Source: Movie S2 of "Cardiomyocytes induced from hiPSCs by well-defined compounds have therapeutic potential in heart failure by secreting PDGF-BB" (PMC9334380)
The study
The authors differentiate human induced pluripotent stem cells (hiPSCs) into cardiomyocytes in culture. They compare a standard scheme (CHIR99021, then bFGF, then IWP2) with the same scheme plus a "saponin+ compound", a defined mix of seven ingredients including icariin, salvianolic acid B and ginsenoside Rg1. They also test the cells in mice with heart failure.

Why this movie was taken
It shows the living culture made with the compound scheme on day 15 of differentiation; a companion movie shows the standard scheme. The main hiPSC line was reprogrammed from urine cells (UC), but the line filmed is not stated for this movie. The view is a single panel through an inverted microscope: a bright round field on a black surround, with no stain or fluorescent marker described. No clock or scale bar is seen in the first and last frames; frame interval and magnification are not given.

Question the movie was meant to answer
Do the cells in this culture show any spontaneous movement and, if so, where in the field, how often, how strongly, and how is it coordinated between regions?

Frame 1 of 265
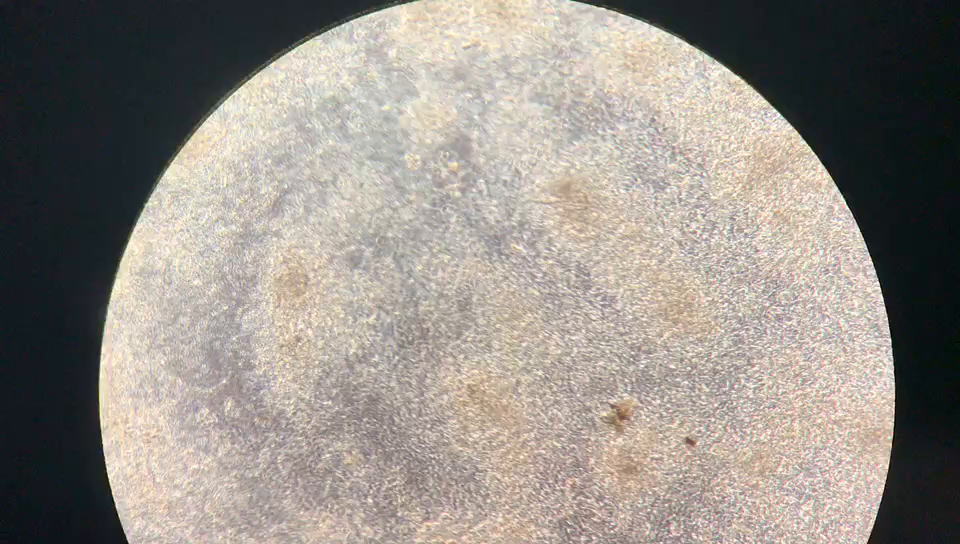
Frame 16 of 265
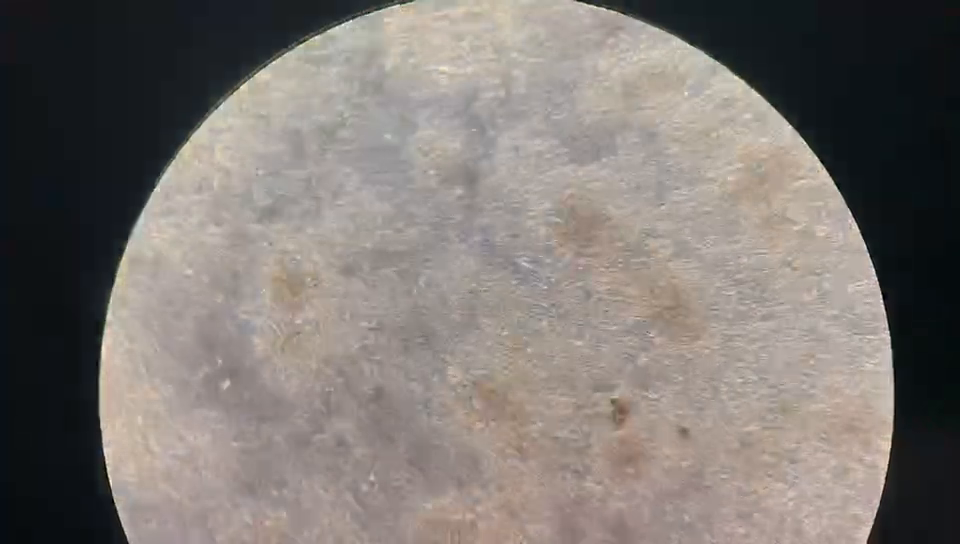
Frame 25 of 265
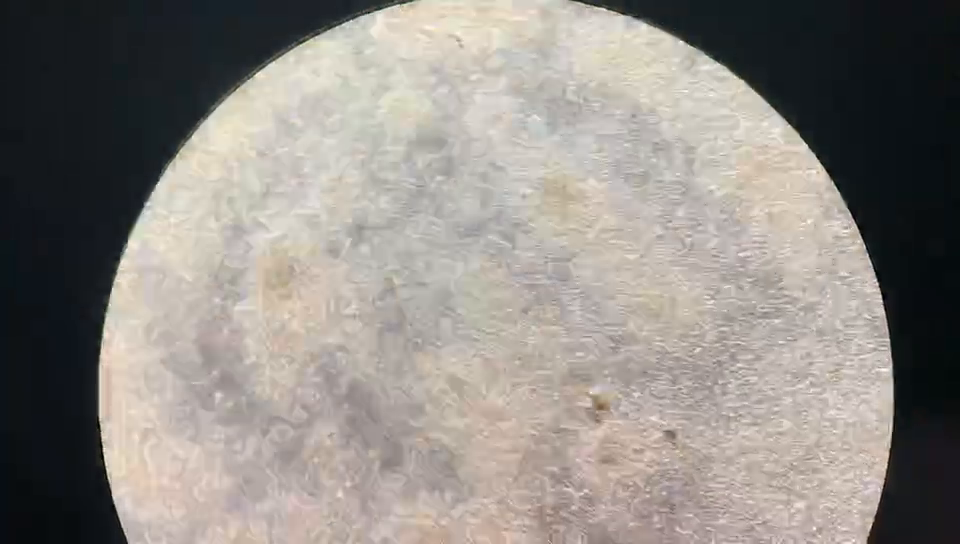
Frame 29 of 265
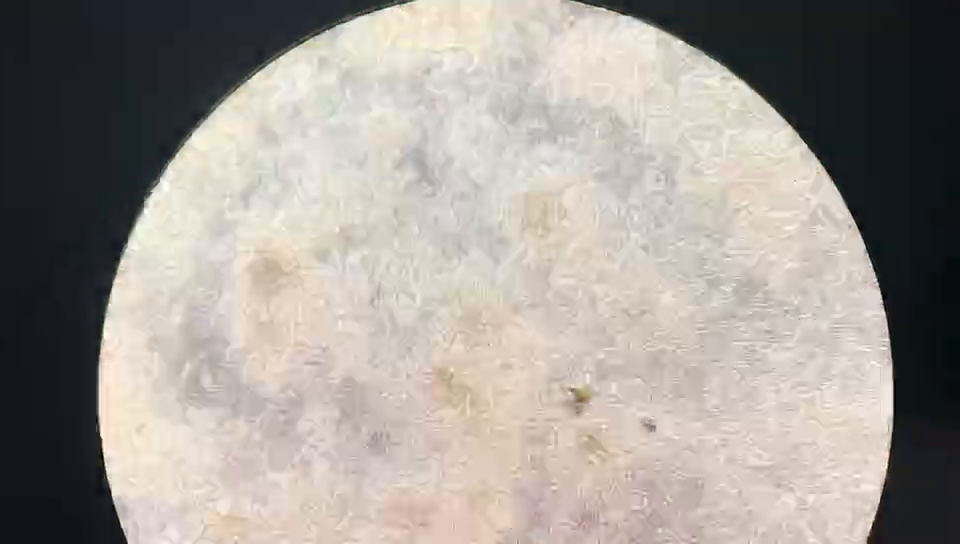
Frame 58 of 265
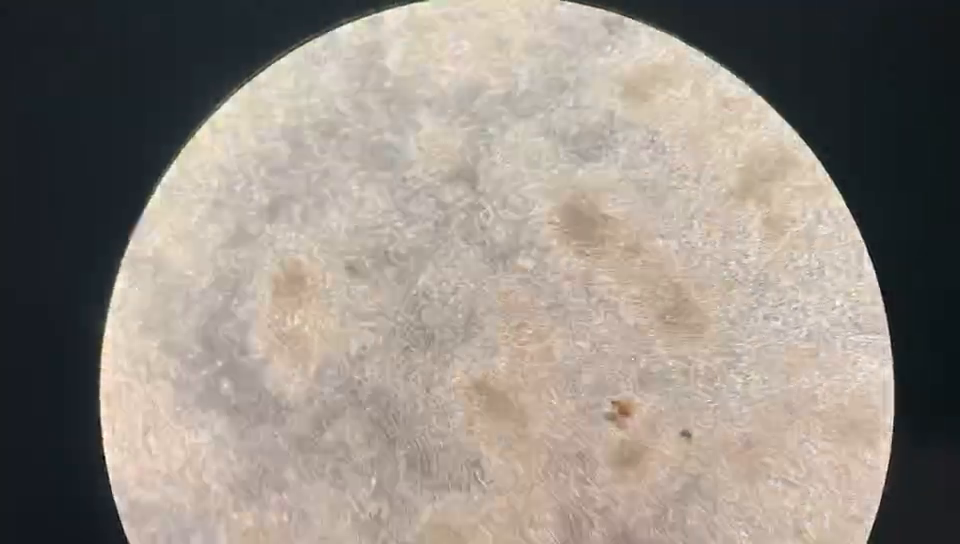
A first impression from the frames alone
Strokes and returns last equally long with no rest phase, so a re-entrant wave is possible. Seen: out and back strokes each take about 10-11 frames, and some part of the sheet is always shortening or lengthening. Known: slowly paced hiPSC-cardiomyocytes usually give a twitch followed by a pause. The earlier notes cite ring cultures in which circling waves beat fast, without long rests and with slow travel. Inference: a lasting regional phase lag, no rest and a fast steady rate together would fit a wave circulating through or beyond the field. If so, the faster rate could reflect re-entry rather than a property of the compound-treated cells. No rotation centre is visible, so this is a guess.

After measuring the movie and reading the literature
Fast beating sheet may carry a circling wave
In the one film of compound-treated human heart cells, the contraction pattern turns once around a point near the top of the view in each of 12 beats, so that dish's fast rate may come from a self-chasing wave, although this was read from movement alone and the electrical activity was never mapped.

The tests that would settle this, electrical or calcium mapping, pacing, a whole-dish view and more dishes, cannot be run on these files. What follows is seen in movement in one movie.

The compound-scheme sheet beats very regularly: 20.8 frames per beat, 1% variation over 12 intervals. The mean position goes out and back in about 11 and 10 frames, and the sheet as a whole is never still; the same measure finds long quiet intervals in the standard-scheme movie. That part of the reader's description holds. Locally it does not: tissue shortens for 40-45% of the beat, faster than it lengthens, with brief plateaus. Nor is lack of rest good evidence for re-entry, since the standard culture's contraction outlasts a whole fast beat.

The reader saw no rotation centre. The strain map shows a candidate: in 12 of 12 beats the time of maximum shortening turns through one full beat around a point near the top of the field. It is stable across ring sizes, and a second tracker finds it except at its coarsest averaging. Lag follows angle around that point more than distance. The standard movie, on a coarser grid, shows none.

The chief rival is a wave crossing the field while a weak patch at the top is stretched passively. I fitted both in an elastic sheet. The rotor explains the strain better overall and especially at the top (15.5% unexplained against 32-38%), and 0 of 47 patch fits gave a centre of the right sense near the measured place, against 20 of 20 rotor fits. Against the rotor: the patch models fit the rest of the field slightly better, the fitted core is broad and displaced, a simpler fit favoured the patch form, one patch fit gave a centre of opposite sense near the same place, and brightness is equivocal. I put re-entry at about 60%.

The paper reports the rate and 'sheets and waves' but, in the passages searched, no re-entry. Its compound cells elsewhere beat at about 0.7 Hz by calcium and every 3 s on electrodes, with one-way activation (Fig. 3). That fits a driver peculiar to this dish, though preparations differ. Re-entry that raises rate and removes long rests is known in human cell rings (PMC7070090), and spontaneous re-entry in rat monolayers (PMC4452796); this would be a new case. The cause of the fast rate is untested. The practical point is that 90 against 30 beats per minute, one movie each, should not be read as cell quality until whole dishes are mapped and paced.

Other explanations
(1) A left-to-right wave from a focus outside the field, with a weak patch stretched passively at the top (about 30%). For: the top patch has low strain (0.08-0.12) and nearly flat phase near 2 frames, close to antiphase with the sheet below; better fit outside the top region. Against: worse fit at the top and 0 of 47 elastic fits gave a +1 centre there; the harmonic relation at the top (-139 degrees) is nearer active areas (-78 to -145) than a mirrored waveform (about +84), but noisy (R 0.58). Only Gaussian patches and uniform stiffness were tried, so this rival is weakened, not excluded.
(2) Missing rest is simply due to fast rate, whatever the source (very likely true, compatible with re-entry or rival 1). S1's contracted plateau lasts about 25 frames, longer than a whole S2 beat. The reader's equal strokes and no rest therefore do not by themselves point to re-entry.
(3) Edge-distorted or non-uniform mechanics (about 7%): not modelled.
(4) Shaking, tracking or frame artefact (about 3%): the field edge is fixed within 1-2 px, local area changes 24%, and field-masked analysis gives the same centre.

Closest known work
Nearest: PMC7070090 (opened passages): hiPSC-cardiomyocyte rings with re-entrant waves beat at 2.4-3.3 Hz against 0.21 Hz without, with no long rest. Same: human cells, rate raised by re-entry, no long rest. Differs: ring-shaped culture, calcium imaging.
PMC4452796 (opened passages): spontaneous re-entry in neonatal rat monolayers on glass, stable 255 ms period, a core, uneven angular delay. Same: plain monolayer. Differs: species, dye, faster.
PMC10850789 (opened passages): waves arise spontaneously in about 83% of 2D hiPSC tissues around a central pillar. Differs: made-in hole.
PMC7511828 (opened): motion vectors in hiPSC sheets; the word search returned only its abstract, so its content on rotation is unchecked.
PMC6004038 (abstract only): re-entry in HL1-6 cells.
Left as new: a probable rotation centre in unstained brightfield strain in this published movie, and its bearing on the paper's one-dish rate comparison.

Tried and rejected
Template matching with a 34 px search clipped at large excursions; replaced by frame-to-frame tracking, checked on a synthetic shift to <0.005 px. First strain map had false high strain at the field edge; redone with a mask and material integration. Brightness phase as an independent test: weak and mixed. Algebraic patch fit: favoured the patch form, but with its patch mid-field. First elastic fit had few starts and placed an opposite-sign centre near the core; repeated with 67 random starts. Harmonic relation: noisy. No duplicate frames in frame differences.

